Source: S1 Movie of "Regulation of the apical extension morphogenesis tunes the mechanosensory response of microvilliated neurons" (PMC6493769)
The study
The authors image cerebrospinal fluid-contacting neurons (CSF-cNs) in zebrafish embryos and larvae. These spinal neurons lie along the central canal, and their apical side faces the fluid in it. When mature, they carry an apical extension made of one cilium surrounded by actin-based protrusions. The authors ask how this extension forms and what it does in sensing.

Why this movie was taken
It is part of the basic description of CSF-cN differentiation; no mutation or drug treatment is described beyond anaesthesia. Three single cells (one ventral, two dorsolateral; not labelled in the frames) express LifeAct-GFP, a marker of filamentous actin, mosaically under the pkd2l1 promoter. Signal is shown in greyscale, brighter where there is more label. The live embryo is mounted on its side in agarose; rostral is left (arrow). Single panel, spinning-disk microscope; Z-stacks spanning the whole cells, presumably shown as projections, every 5 min from 22 hours post-fertilization for about 8.5 h. Playback is labelled x900. No scale bar.

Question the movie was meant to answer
How do the shape of each cell and the distribution of its F-actin change over time, especially at the apical side?

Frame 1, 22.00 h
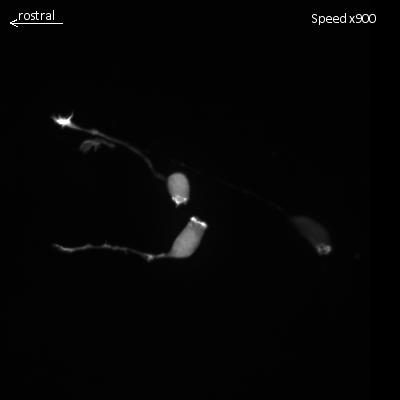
CSF-cNs are neurons that keep an epithelial-type polarity: the apical surface faces the central canal, while an axon leaves the opposite side of the soma. When mature, each carries an apical extension of one cilium surrounded by actin-based protrusions, thought to help it sense the fluid. This movie asks how actin at that surface is reorganised as the extension forms. LifeAct-GFP reports F-actin but not the cilium itself, and its even glow in the somata probably includes unbound or monomer-bound probe.

At 22 h the three cells are already polarised and differentiating as neurons. The two dorsolateral cells point their actin-rich ends ventrally and the presumed ventral cell points its own dorsally, so the unlabelled canal must lie between them. F-actin is concentrated in a narrow apical band, with strong spots at the ventral cell's two apical corners, as expected for a junctional belt seen side-on. Only short points project beyond it, so no long apical extension is evident yet.

All three axons run rostrally. The brighter dorsolateral neuron's axon ends in an actin-rich growth cone with filopodia, so axon growth is under way before the apical extension has matured. The faint branched structure nearby is probably the growth cone of the dim dorsolateral cell.

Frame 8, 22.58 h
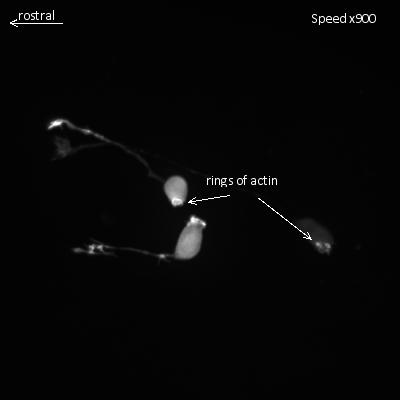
The dorsolateral CSF-cNs carry their apical F-actin as rings, most clearly in the brighter cell, where a bright rim surrounds a dimmer centre. This is probably the actin belt anchored at junctions with neighbouring cells, framing the apical membrane that faces the canal. A ring was already discernible at 22 h, so this is less new assembly than a tidier outline, with fewer points projecting beyond it. The ventral cell's apex still looks like a band, as a ring seen edge-on would; its short projections come and go, and no stable extension has formed.

The axons behave independently. The ventral axon advances rostrally until about 22.3 h, then pulls back well behind its starting point while actin-rich side protrusions appear along its distal shaft, suggesting exploratory remodelling. The brighter dorsolateral growth cone extends and withdraws filopodia with little net advance. The faint growth cone advances steadily; its neurite follows the brighter axon, and a thin trace continuing caudally supports its origin in the dim cell.

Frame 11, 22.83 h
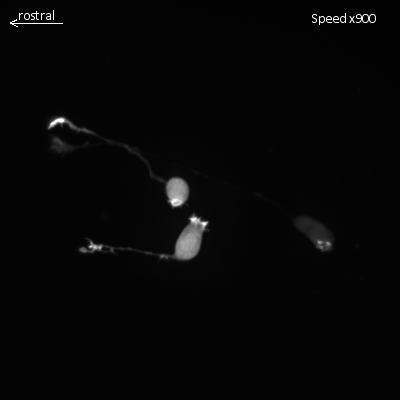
The CSF-cNs keep their apical actin belts while short protrusions are remodelled around them. The brighter dorsolateral cell still has a closed F-actin rim around a dimmer centre, now with a few fine spikes at its edge, and the dim cell also keeps its ring-like apical signal. That persistence fits a junction-anchored belt. The ventral cell's band has become spikier: short points project dorsally from the apex and sideways from its corners. Local filament polymerisation probably drives them. The dorsal ones could be early apical protrusions, but the sideways ones may instead probe between neighbouring cells, and none yet forms a lasting extension.

The axons make little net progress. The ventral axon's tip pulls back slightly further while its actin-rich branches gather just behind it, and the brighter dorsolateral growth cone stays bright but nearly stationary. A faint process now visible leaving the dim soma rostrally, in line with the trace seen earlier, strengthens the case that the faint growth cone belongs to that cell.

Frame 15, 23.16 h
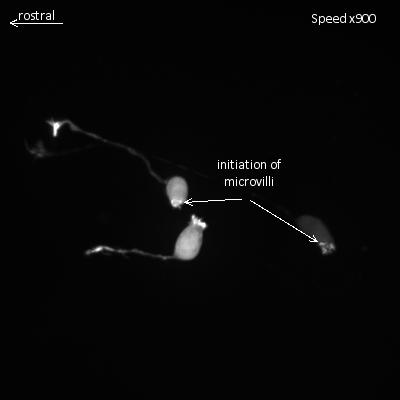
The dorsolateral CSF-cNs carry short actin-based protrusions on the apical surface, which the authors mark here as initiation of microvilli. The brighter cell's F-actin rim becomes less even, with short knobs projecting toward the canal, and the dim cell's apical signal is a cluster of small spots. Probably actin is bundling into short parallel filaments that push out the membrane inside or along the junctional belt. Similar points projected from the brighter cell at 22.00–22.17 h, before its rim tidied, so the label marks no sharp onset there. The knobs are still tiny, so their persistence needs checking, and LifeAct cannot show whether a cilium is present. The ventral cell, though not marked, loses most of its sideways spikes and keeps short dorsal points, most clearly at its rostral corner, which makes early apical protrusions there more plausible.

The dim cell's growth cone keeps advancing, passing the nearly stalled brighter one, which redirects its actin ventrally. Its neurite is briefly traceable almost to the dim soma, strongly supporting that origin. The ventral axon loses its side branches and becomes streamlined without net advance.

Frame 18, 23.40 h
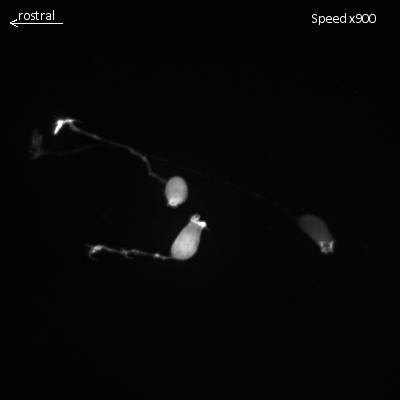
The CSF-cNs are still remodelling their apical actin, and early protrusions are not yet stable. The brighter dorsolateral cell loses most of its distinct knobs and now has a compact F-actin cap with a small dim centre, so the first microvilli there were probably short-lived or have folded back into the rim. The dim cell's cluster of spots resolves into a small frame with points at its corners, consistent with protrusions rising from a junctional belt. The ventral cell keeps a dense apical bar, strongest at its caudal corner, while its rostral points give way to a small loop bulging dorsally. This may be a membrane ruffle or several protrusions overlapping in projection.

The dim cell's axon can now be followed faintly from its soma along the brighter axon's path to the faint growth cone, all but settling its origin. That growth cone stops advancing and spreads dorsally, whereas the brighter one extends its actin-rich ventral branch. The ventral axon regrows short side protrusions without net advance, so its streamlining was temporary.

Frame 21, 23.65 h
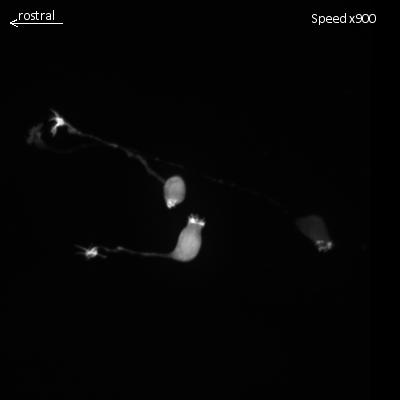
The ventral CSF-cN replaces its broad apical bulge with several short F-actin spikes. The loop first shrinks to a compact bright patch, then flattens into the apical band, and by the end a crown of fine points rises dorsally from that band. This favours the ruffle or overlapping-protrusion reading of the loop over a stable structure. The spikes are probably newly polymerised microvillus-like bundles, but they appear only in the last frame, so their persistence is untested. The brighter dorsolateral cell's apex becomes more pointed, with its F-actin rim unevenly loaded, and the dim cell's frame breaks into a row of spots. Both are still remodelling.

The ventral axon gathers its F-actin into a compact growth cone with radiating filopodia while its shaft smooths, and it edges rostrally, perhaps resuming growth. The brighter dorsolateral growth cone loses its dominant ventral branch and sends filopodia several ways; its axon straightens near the soma, possibly under tension. The dim cell's growth cone has shifted dorsally, so its earlier spreading was the start of a turn.

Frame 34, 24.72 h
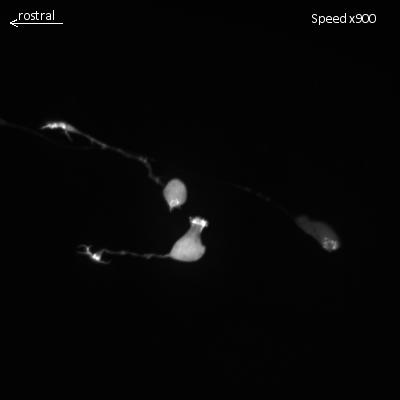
The CSF-cNs keep their apical actin belts while their somata reshape. The ventral cell becomes flask-shaped, its base broadening below a narrow neck that ends at the dense F-actin band, probably as its body is remodelled while junctions hold the apex at the canal. Its crown of spikes does not last as a set: short dorsal points come and go, suggesting repeated turnover of early protrusions. The brighter dorsolateral cell rounds up, keeps its F-actin rim and ends with a small point projecting toward the canal, whose persistence is untested. The dim cell elongates, and its apical spots again outline a ring.

The dim cell's growth cone resumes rostral growth and leaves the field by about 24.5 h, trailing its axon. The brighter one explores dorsally, then streamlines rostrally and edges forward, perhaps guided by that axon or a shared substrate. Its axon bends again near the soma, so any earlier tension was not sustained. The ventral growth cone reaches rostrally until about 24.15 h, then withdraws, so the growth suggested earlier was not sustained.

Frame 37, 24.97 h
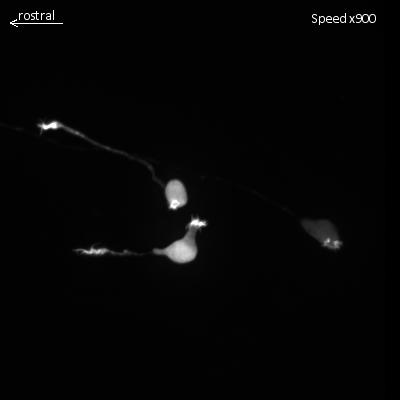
The ventral CSF-cN's soma shifts rostrally while its apex stays in place, which supports the earlier idea that junctions hold the apex at the canal. Until 24.89 h its base keeps a pointed caudal corner; by 24.97 h that corner is gone, the soma is round below a thinner neck and a blunt process fills the axon base, perhaps because cortical contraction moves cytoplasm there. The recording seems to have a short break just before 24.97 h, so this change may have taken longer than one five-minute step. Short F-actin spikes re-form dorsally on its apical band, so protrusions are still turning over.

The brighter dorsolateral cell's apical point is absent at 24.81 h, returns at 24.89 h and is blunted again by 24.97 h, so it is not yet a stable extension. Its rim ends as a compact, intense ring, probably with more F-actin. The dim cell shortens and its ring breaks into spots projecting past the soma edge, consistent with early microvilli.

The ventral growth cone gathers its branches, then stretches rostrally with little tip advance. The brighter dorsolateral axon loses side protrusions near its bend, while its growth cone compacts and regrows short filopodia, barely advancing.

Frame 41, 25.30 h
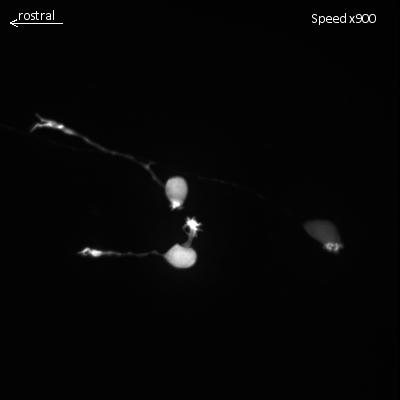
The ventral CSF-cN separates its soma from its apex: the soma rounds up and settles ventrally, leaving the neck as a thin, sharply set-off stalk. The blunt process in its axon base withdraws by 25.14 h, so that bulge was transient. The apical F-actin band narrows into a compact tuft, perhaps because the junctional belt constricts or turns. Its spikes now radiate all round, and some point back along the neck, so not all can be microvilli facing the canal; some probably probe neighbouring cells. The apex also shifts slightly rostrally, so it is less fixed than I suggested.

The brighter dorsolateral cell tapers to a short apical neck, and its ring closes into a dense cap with small points. The dim cell's apical spots gather into a tighter frame.

The brighter dorsolateral growth cone forks from 25.05 h and edges rostrally, while its axon sprouts a small side branch at the bend near the soma by 25.30 h. The ventral growth cone compacts and pulls back slightly.

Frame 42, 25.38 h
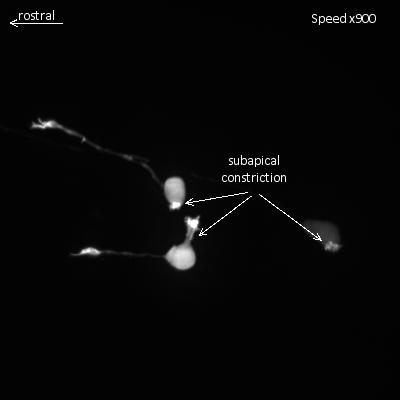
The CSF-cNs narrow just below the apical surface, a step the authors now mark as subapical constriction in all three cells. It is clearest in the ventral cell, where a slender neck still links the soma to the F-actin-rich apex, and milder in the dorsolateral cells. The narrowing has developed over earlier frames rather than starting here. The ventral neck shows F-actin streaks running lengthwise, probably its cortex or longitudinal bundles. With no bright band across the neck, a purse-string is not evident, so the soma pulling away from a junction-held apex may contribute; weaker actomyosin tension remains possible.

Most of the ventral cell's radiating spikes are lost within five minutes, leaving mainly two dorsal corner points, so most were transient probes rather than stable microvilli. The soma now tapers into the neck, so the sharp boundary I described was temporary.

The ventral growth cone extends a thin leading process rostrally, while the brighter dorsolateral one folds its fork into short filopodia without clear advance.

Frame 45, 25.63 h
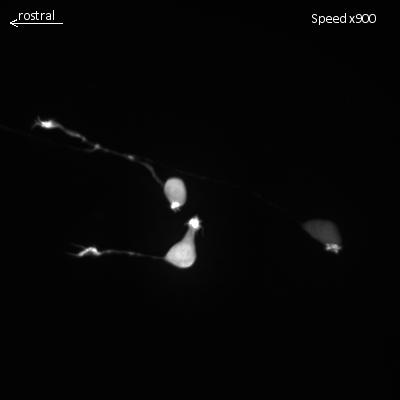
The ventral CSF-cN partly refills its neck: the soma shifts dorsally and tapers into a broader, smoother cone, leaving the narrowest part just below the apex. Subapical constriction is therefore not a steady thinning of the whole neck. Cytoplasm probably moves back in, and the lengthwise F-actin streaks give way to an even glow, so any bundles there were short-lived or are now masked. The apex rounds into a dense F-actin knob with short spikes all round, replacing the two corner points; radial spikes are thus recurrent, though their individual lifetimes remain unclear.

The brighter dorsolateral cell keeps a compact cap, now with fine points toward the canal, and the dim cell's apical F-actin spreads into a spiky band. Both fit continuing microvillus-like growth.

The dim cell's soma tapers rostrally into its now better traceable axon. The brighter axon gains an F-actin-rich node with a side process lying along that axon, possibly contacting it. The ventral growth cone bows and splits its leading process; neither growth cone clearly advances.

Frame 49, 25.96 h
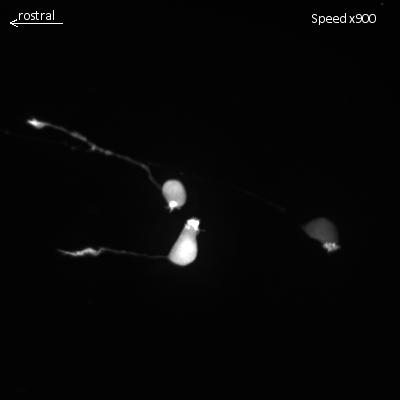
The ventral CSF-cN reverses most of its subapical constriction: its neck widens step by step until the soma tapers almost directly into the apex. The soma draws closer to the apex and ends as an upright teardrop, so cytoplasm is probably being pushed back toward the canal while junctions keep the apex near its place. The constriction marked earlier is therefore reversible in this cell. Its apical F-actin opens from a round knob into a broader, frayed cap, as expected if the junctional belt relaxes or turns; spikes still point in several directions.

The brighter dorsolateral cell ends with a fresh point toward the canal, whose persistence is untested, while the dim cell keeps its spotted, spiky apex.

Two growth cones now advance. The brighter dorsolateral one drops most filopodia and streamlines rostrally, and the ventral one consolidates its branches into one thin leading process by 25.88 h. The brighter axon's node sprouts brief dorsal spikes but loses its lengthwise side process, so any contact there was transient.

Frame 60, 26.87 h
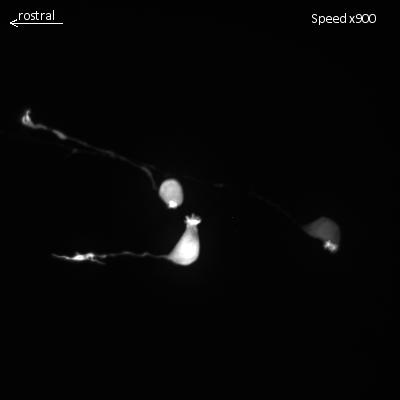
The ventral CSF-cN rebuilds its apical actin as a crown of short, dorsally pointing F-actin spikes on a flattened band, the orientation expected of microvilli facing the canal. Points show from about 26.29 h and the full crown by 26.87 h; individual spikes still change, so the set may outlast its members. A curled process hangs caudally beside the neck at 26.04–26.21 h and is lost by 26.37 h, as a probing filopodium would be. The neck narrows again below the band as the base broadens, so subapical constriction recurs in this cell, perhaps through renewed cortical tension.

The brighter dorsolateral cell's canal-facing point flattens by 26.46 h, regrows to its longest at 26.70 h and blunts again, so it is not yet a stable extension. The dim cell alternates between ring and spots.

The brighter dorsolateral growth cone first hooks ventrally at 26.29–26.37 h, then points dorsally from 26.46 h and keeps that orientation, possibly following a guidance cue after sampling both sides. A swelling on its axon moves rostrally between 26.21 and 26.37 h while the tip barely advances, then nearly stops; it may be a brief travelling actin wave, as described in cultured neurons (PMC5372798). The ventral growth cone reaches rostrally until 26.21 h, spreads and pulls back by 26.37 h, then streamlines and re-advances.

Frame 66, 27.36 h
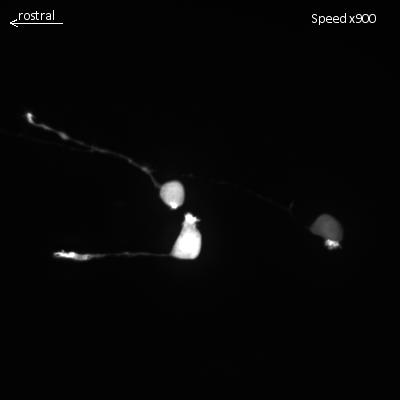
The ventral CSF-cN dismantles its crown while its cell body shortens. The dorsal F-actin spikes thin to a few corner points by 27.12 h, and the apex ends as a compact knob with a caudal point and ragged shoulders along a widened neck, so neither the crown nor the subapical constriction lasts. The soma's base rises and flattens, probably as cortical contraction pushes cytoplasm toward the junction-held apex. The brighter dorsolateral cell fringes its canal-facing cap with fine points at 27.20–27.28 h, then blunts again. The dim cell rounds off its rostral taper, and its apical spots merge into a spiky band.

The ventral growth cone reaches rostrally at 27.03 h, withdraws and condenses into a dense club on a straightened shaft, suggesting tension. The brighter dorsolateral growth cone shrinks and briefly points rostrally before turning dorsally again, without net advance. Its axon swelling now barely moves, which weakens my travelling-wave reading. The dim axon sprouts a short side branch near its soma by 27.36 h.

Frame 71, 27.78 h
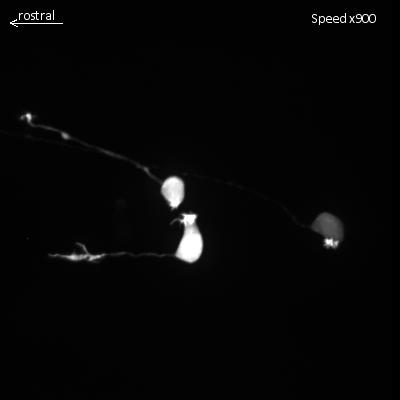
The ventral CSF-cN reopens its apex and narrows again below it, so subapical constriction keeps recurring. Its F-actin knob compacts by 27.53 h, flares at the corners by 27.61 h and ends as a flat band with short dorsal corner points above a distinct neck, while the flattened base rounds out ventrally. Probably the junctional belt spreads as cytoplasm moves back into the soma. At 27.78 h a long, curved process reaches rostrally from just below the band. Its length and sideways direction suggest a filopodium probing neighbouring cells rather than a microvillus.

A fourth, very faint cell emerges rostral to the ventral one, standing just dorsal to the ventral axon: a small dorsal spot first, then by 27.69–27.78 h an upright column beneath it. It is probably another CSF-cN switching on the reporter, with its apical F-actin band already in place.

The brighter dorsolateral cell elongates and tapers toward its F-actin cap from 27.61 h, a milder subapical narrowing. The dim cell's apical band separates into distinct spikes.

The brighter axon sprouts side protrusions at 27.69 h and loses them; its growth cone regrows filopodia with little advance, and its swelling stays put. The dim axon's side branch shrinks to a stub at 27.45 h and is gone by 27.53 h. The ventral growth cone's dense club thins into a leading process with side branches, returning to exploration.

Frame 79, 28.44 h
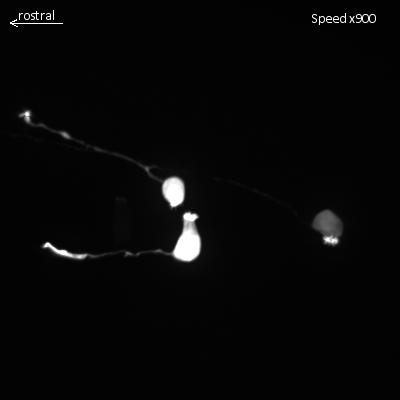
The ventral CSF-cN reshapes its apex again. The long sideways process is gone by 27.86 h, leaving a rostral stub that lasts to 27.94 h; because the crown spikes also change from frame to frame, this short life alone cannot tell a filopodium from a microvillus. The apical F-actin shrinks to a narrow knob by 28.02 h, reopens into a band with corner points, and ends as a smooth cap with few spikes. Below it the neck narrows and dims, so subapical constriction returns, again without a bright band across the neck. The brighter dorsolateral cell's canal-facing points change from frame to frame, and the dim cell keeps its spotted apex; neither has a stable extension. The faint fourth cell goes on brightening faster than the dim cell does, which favours rising reporter expression over a display change; its brightest part is a dorsal band, as in the ventral cell.

The ventral growth cone stops branching and turns dorsally. Its side branch lengthens, curls over and is lost by 28.19 h, while F-actin fills one thick, curved leading segment whose tip edges rostrally, probably a switch from exploration to directed growth. The brighter axon's bend sprouts a process at 28.11 h and again by 28.44 h, now directed caudally, perhaps along the dim axon; its growth cone barely advances.

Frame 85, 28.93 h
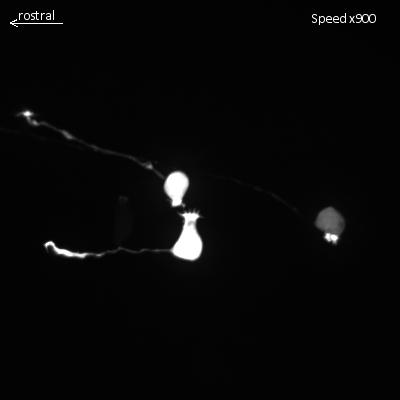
The brighter dorsolateral CSF-cN forms its clearest subapical constriction so far. Its soma, rounded at 28.44 h, tapers toward the canal, and by 28.93 h a short neck ends in a blunt F-actin cap. Short spikes splay sideways from the cap at 28.60–28.85 h, then are mostly lost, so they behave like transient probes. As in the ventral cell, a junction-held apex with cytoplasm drawn into the soma could produce this shape.

The ventral cell widens its smooth cap into a flared band from 28.52 h, with its corners reaching sideways, then raises a crown of fine dorsal spikes by 28.93 h. Microvillus-like protrusions can thus be rebuilt after the earlier crown was dismantled, though their persistence is untested. The dim cell gathers its apical F-actin into two dominant spots. The faint fourth cell keeps brightening, and at 28.77 h a short process links its base, in projection, to the ventral axon; it may be the start of its own axon or a side branch of the ventral one.

The ventral growth cone stays thick but curls its tip into a hook without advancing, which weakens my directed-growth reading. The brighter axon loses its caudal process by 28.52 h; its growth cone reaches rostrally, then shortens without net advance. The dim axon's side protrusions near its soma appear only briefly, around 28.60 h.

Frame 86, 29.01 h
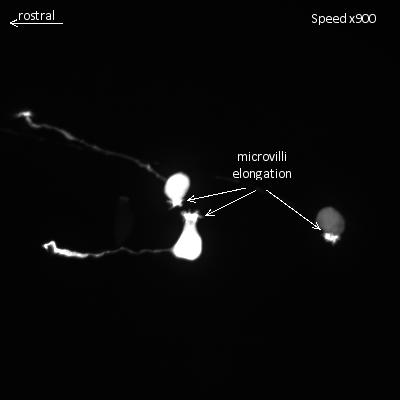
The CSF-cNs all carry actin-rich protrusions around their apices, a phase the authors now mark as microvilli elongation. Probably, filament assembly at the protrusion tips is starting to outpace disassembly, but the ventral cell's spikes do not visibly lengthen over these five minutes. Its crown persists on the flared band with fewer, blunter dorsal points and upturned corners, so the crown outlasts the exact form of its spikes. Just below, the neck is slightly dimmer than the band and soma, which are both at the display's ceiling here; a thin column of cytoplasm would look the same, so this does not show a region poorer in F-actin.

The brighter dorsolateral cell keeps its short neck and regrows several spikes. Some splay sideways and others angle toward the canal, so not all are clearly microvilli. In the dim cell, the two dominant apical spots merge into a spiky band, again without a long extension.

The ventral growth cone kinks its hooked tip and sprouts a short rostral point, while the brighter dorsolateral one reaches slightly rostrally; neither advance is yet secure.

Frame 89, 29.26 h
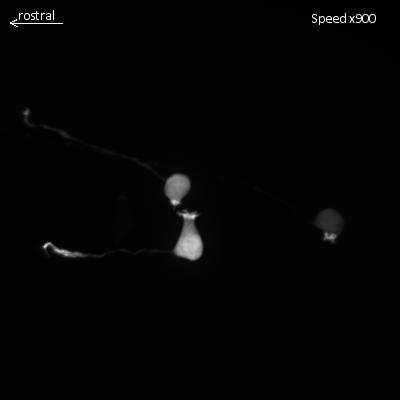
The CSF-cNs keep F-actin concentrated at their apices and go on remodelling the protrusions there. All cells look dimmer because the display is less saturated, with cells and axons falling together, so this is not F-actin loss, and faint spikes may now be missed. The ventral cell keeps its flared band, with curved protrusions reaching sideways from the corners and short points facing the canal, so its crown is lasting longer as a set, without clear lengthening. The brighter dorsolateral cell has a compact cap with one fine, faint point toward the canal, a candidate microvillus whose persistence is untested. The dim cell's band separates into knobs and points.

The ventral neck is dimmest just below the band and brightens smoothly into the soma, as a column of cytoplasm that widens away from the apex would. No bright band crosses it, which again argues against an obvious purse-string.

The brighter dorsolateral growth cone turns dorsally, its rostral reach not sustained. The ventral one keeps its hook without advancing, with F-actin streaked lengthwise, probably in bundles.

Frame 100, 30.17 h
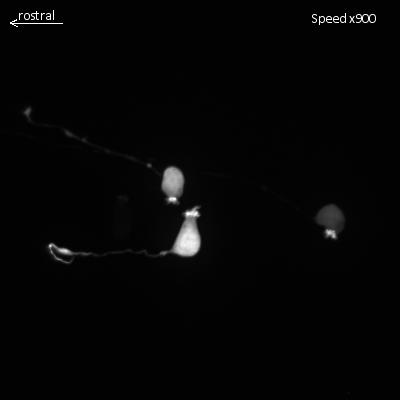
The brighter dorsolateral and ventral CSF-cNs extend longer actin-rich protrusions across the presumed canal, but these remain unstable. The ventral cell's rostral corner stands up as a thick point by 29.43 h, then lowers. The dorsolateral apex stretches caudally from 29.59 h, and by 29.76 h F-actin nearly bridges it and that corner. The link persists at 29.84 h but is gone by 29.92 h. The projection cannot show whether the cells touched; probably their protrusions overlapped and then withdrew. The ventral cell instead raises a longer, caudally slanted process from a narrower band, already present at 30.09 h and still there at 30.17 h, a candidate for microvillus elongation. The dim cell keeps splayed apical spots without clear lengthening.

The brighter dorsolateral soma changes from round to notched, angular and finally oval, while its F-actin cap remains at the canal end, suggesting cortical tension or pressure from unlabelled neighbours.

The ventral soma tapers into a thicker axon base, which briefly sprouts a side process around 29.67–29.84 h. Its growth cone folds back: a long, thin branch grows caudally from the hooked tip and lengthens steadily, while the tip pulls back slightly, further weakening my directed-growth reading. The brighter dorsolateral growth cone remains turned dorsally without advancing.

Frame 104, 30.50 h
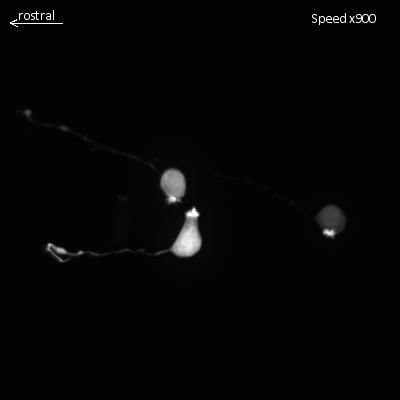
The ventral CSF-cN keeps a dorsal actin-rich projection while reshaping it. The long, slanted process becomes more upright by 30.25 h, then shortens and merges into a broader peak, ending at 30.50 h as a compact tuft with one central point facing the canal. Elongation is therefore not sustained, but the lasting peak suggests that protrusions are being gathered over the apex, perhaps by bundling or by shortening of the longest filaments.

The brighter dorsolateral cell stays elongated until 30.42 h, then shortens and rounds up by 30.50 h. Its F-actin cap stays in place while its splayed spikes change, so soma shape and apical position remain partly independent. The dim cell rounds off its rostral taper and draws its apical spots into a denser band. The faint fourth cell, still brightening, tapers at its base into a short rostral process by 30.50 h, perhaps the start of an axon like those of its neighbours.

The ventral growth cone shortens and straightens its curled branch, with little tip advance, as F-actin spreads caudally into the shaft. The brighter axon loses the node near its soma; its growth cone compacts without clear advance.

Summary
CSF-cNs are neurons that keep an epithelial polarity: an F-actin-rich apex faces the central canal while an axon leaves the other side. All three cells were already polarised at 22.00 h, with apical actin as a ring or band, probably a junctional belt, and a few short points. The authors mark microvilli initiation at 23.16 h, though similar points came and went before. Subapical constriction was marked at 25.38 h; the ventral neck fell from about half the soma width at 24.15 h to a quarter, was back to half by 25.96 h, then narrowed repeatedly, while the apex stayed near the canal. The ventral cell raised dorsal crowns at 26.87 and 28.93 h. Microvilli elongation was marked at 29.01 h; longer protrusions nearly bridged two cells at 29.76–29.84 h, and a slanted ventral process at 30.09–30.25 h shortened into a tuft by 30.50 h. Meanwhile, the dim dorsolateral axon left the field by about 24.5 h, the brighter one advanced modestly, and the ventral one retracted until 23.40 h, then regrew to slightly beyond its starting position. A faint fourth cell appeared from about 27.4 h.

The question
The movie answers this partly. F-actin stays concentrated apically throughout, changing from a ring or band with short points (22.00 h) to spiky, remodelled caps (23.65, 26.87, 30.50 h). The ventral cell goes from columnar to necked (25.38, 25.63, 28.44 h). The brighter dorsolateral cell narrows less, most clearly around 28.93 h, and swings between round and elongated; the dim one ends rounder. Shape and actin location are therefore clear. The order of initiation, constriction and elongation rests partly on the authors' labels, because the events overlap and reverse. Lasting elongation is not shown, individual microvilli are not resolved, and the cilium is unlabelled. Three cells and changing display brightness prevent comparison of actin amounts between times. The movie holds still at the four labels and seems joined from six blocks (new ones at 23.65, 24.97, 26.46, 27.78 and 29.26 h), so changes across a join may have taken longer than five minutes, and exact ages are uncertain.

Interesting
1. Soma shape changes repeatedly while the apex stays near the canal. Junctions may anchor the apex while cortical tension, or pressure from neighbours, moves cytoplasm. I am confident of the reversals, but not of the cause. Test: image myosin II and junction reporters together, then inhibit myosin or laser-cut the neck.

2. The dim cell's axon ran along the brighter axon and overtook its nearly stalled growth cone (23.16 h). It may use that axon or a shared substrate as a track. The overtaking is clear; contact is uncertain in projection. Test: ablate the leading axon and measure the follower's speed and path.

3. A faint upright cell appears rostral to the ventral one: first a dorsal spot around 27.4 h, then a column by 27.78 h, a possible link to the ventral axon at 28.77 h and a short rostral process from its base at 30.50 h. It brightens faster than the dim cell and stays visible after the display is dimmed, so it is probably a CSF-cN newly expressing the reporter, with apical actin already in place. I am fairly sure it is a real new signal, less sure of its identity or whether the process is an axon. Test: continue imaging at fixed settings with a pan-CSF-cN marker.

